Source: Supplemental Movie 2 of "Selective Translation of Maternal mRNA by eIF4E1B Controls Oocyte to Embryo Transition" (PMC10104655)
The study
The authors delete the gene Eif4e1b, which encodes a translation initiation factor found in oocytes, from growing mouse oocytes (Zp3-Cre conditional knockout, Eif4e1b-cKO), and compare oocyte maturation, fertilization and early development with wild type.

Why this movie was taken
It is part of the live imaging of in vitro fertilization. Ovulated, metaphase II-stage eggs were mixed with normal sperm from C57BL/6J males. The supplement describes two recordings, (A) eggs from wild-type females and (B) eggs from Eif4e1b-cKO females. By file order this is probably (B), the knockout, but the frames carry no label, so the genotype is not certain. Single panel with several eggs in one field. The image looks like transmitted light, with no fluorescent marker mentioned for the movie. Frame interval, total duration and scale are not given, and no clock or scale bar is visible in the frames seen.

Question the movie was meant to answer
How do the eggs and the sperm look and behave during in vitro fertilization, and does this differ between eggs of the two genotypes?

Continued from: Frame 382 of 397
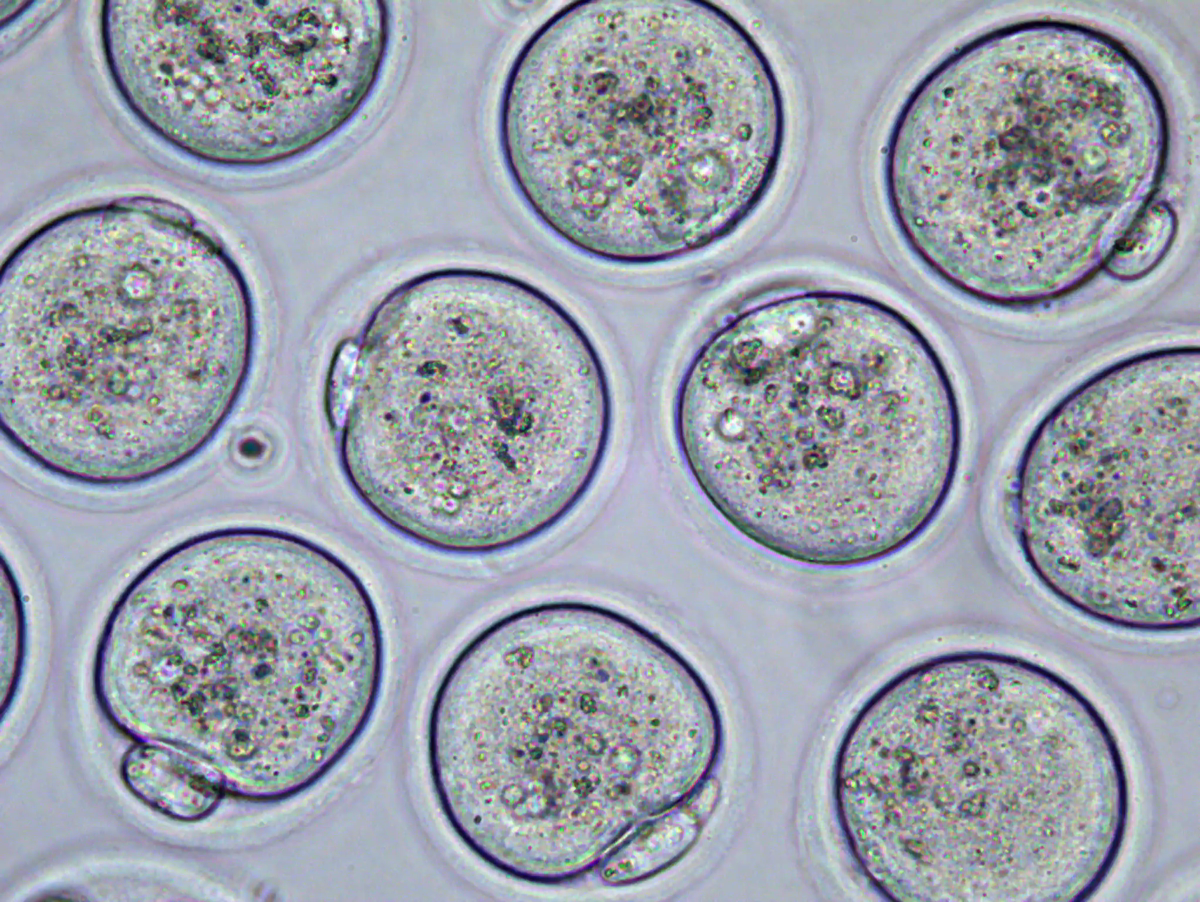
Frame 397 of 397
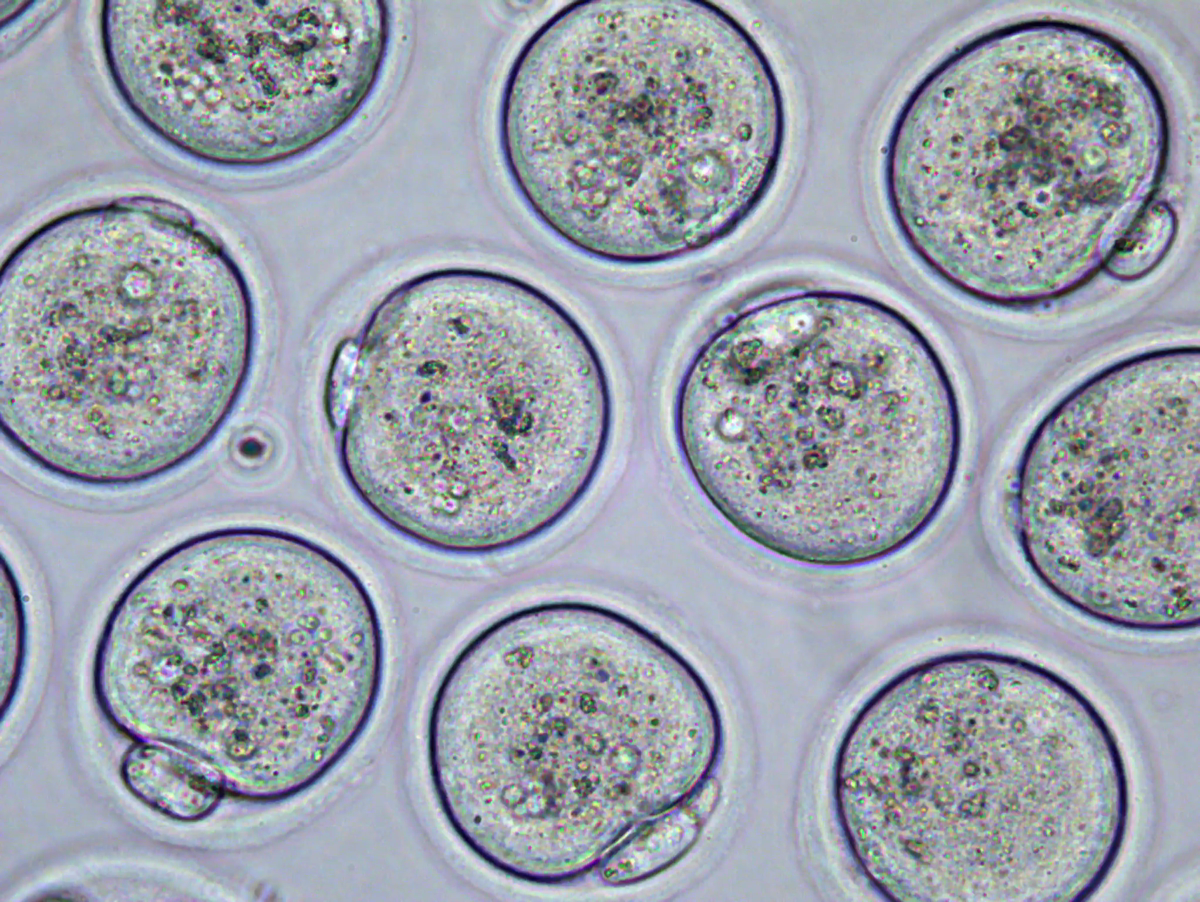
The eggs end the recording with no visible step out of metaphase II. In the central egg, the dark granule clumps, the flattened polar body and the slightly flattened cortex beside it all hold their places, and no egg forms a second polar body or pronucleus. The arrest itself is inferred from the known egg stage and the first polar bodies, because no spindle can be seen. In mouse eggs generally, high CDK1 activity and EMI2 maintain this arrest until sperm-triggered calcium signals lead to its release, but none of these is visible here. Even after fusion, the second polar body starts to bulge only about 28 minutes later [PMC12894720], so a recording of seconds could not show it.

No sperm is seen swimming, crossing a zona or fusing, and the small bodies outside the zonae remain unidentified. The movie therefore shows intact, coarse-textured eggs over what is probably a short period, without the active sperm seen under the zonae in the companion recording. It does not show failed fertilization. A confirmed genotype for each recording, the frame interval and later pronuclear counts would be needed to test an EIF4E1B effect.

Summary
Ovulated mouse eggs wait at metaphase II, held there by high CDK1 activity and EMI2. In normal fertilization, sperm cross the zona pellucida and fuse, calcium oscillations release the arrest, and the egg empties its cortical granules, extrudes a second polar body and forms pronuclei. Stored maternal proteins and mRNAs support these steps, so losing EIF4E1B could disturb them.

No such step became visible here. At frame 1 the eggs are single-celled and intact, several with a polar body, probably the first. At frames 121, 242, 321 and 397 they keep their outlines, cortical indentations and granule layout, without a new polar body or clear pronucleus. Granules typically wander about 0.3 µm in all, and the lower-right egg slides about 0.7 µm, if an egg is 75 µm wide. Real times are unknown, but the small change suggests a short recording; a second polar body begins to bulge about 28 minutes after fusion [PMC12894720].

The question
The movie answers in part. The eggs look intact but coarse-textured and show no visible response. No sperm can be seen swimming, crossing a zona or fusing (frames 1 to 397), although one egg's trembling may betray a hidden one. The companion recording, by contrast, shows several sperm beating between membrane and zona. The supplement describes that accumulation for knockout eggs, so these eggs are more likely wild type than the file order suggests. If so, the two recordings differ as described: sperm gather under the zona of knockout eggs but not of wild-type eggs. The match rests on content alone, and extra sperm can also enter the space around normal mouse eggs [PMC12894720]. The stillness is not evidence of failed fertilization.

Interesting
First, no active sperm appear under these zonae, unlike in the companion. A working zona block could explain this: without ovastacin, which cleaves ZP2, extra sperm accumulate there [PMC5778054]. Few sperm or washing could also explain it. Confidence in the contrast is high, in its cause low. Confirmed genotypes, sperm counts and a ZP2 cleavage assay would test it.

Second, the upper-middle egg trembles every four to five frames, by about 0.04 µm, until roughly frame 300. A hidden sperm may be shaking it; at 4 to 9 beats a second [PMC4354980] the whole movie would last about 10 to 25 seconds. Local vibration is possible. Confidence is low; focusing through the whole egg at a known frame rate would decide.

Third, eggs hold clumped granules and vacuoles, and the lower-left and lower-middle eggs are dented by broad polar bodies. Similar features in the companion eggs argue against a genotype effect. Egg quality or ageing, and flattening under the zona, may explain them. Organelle dyes and 3D polar body volumes in age-matched eggs would test this.

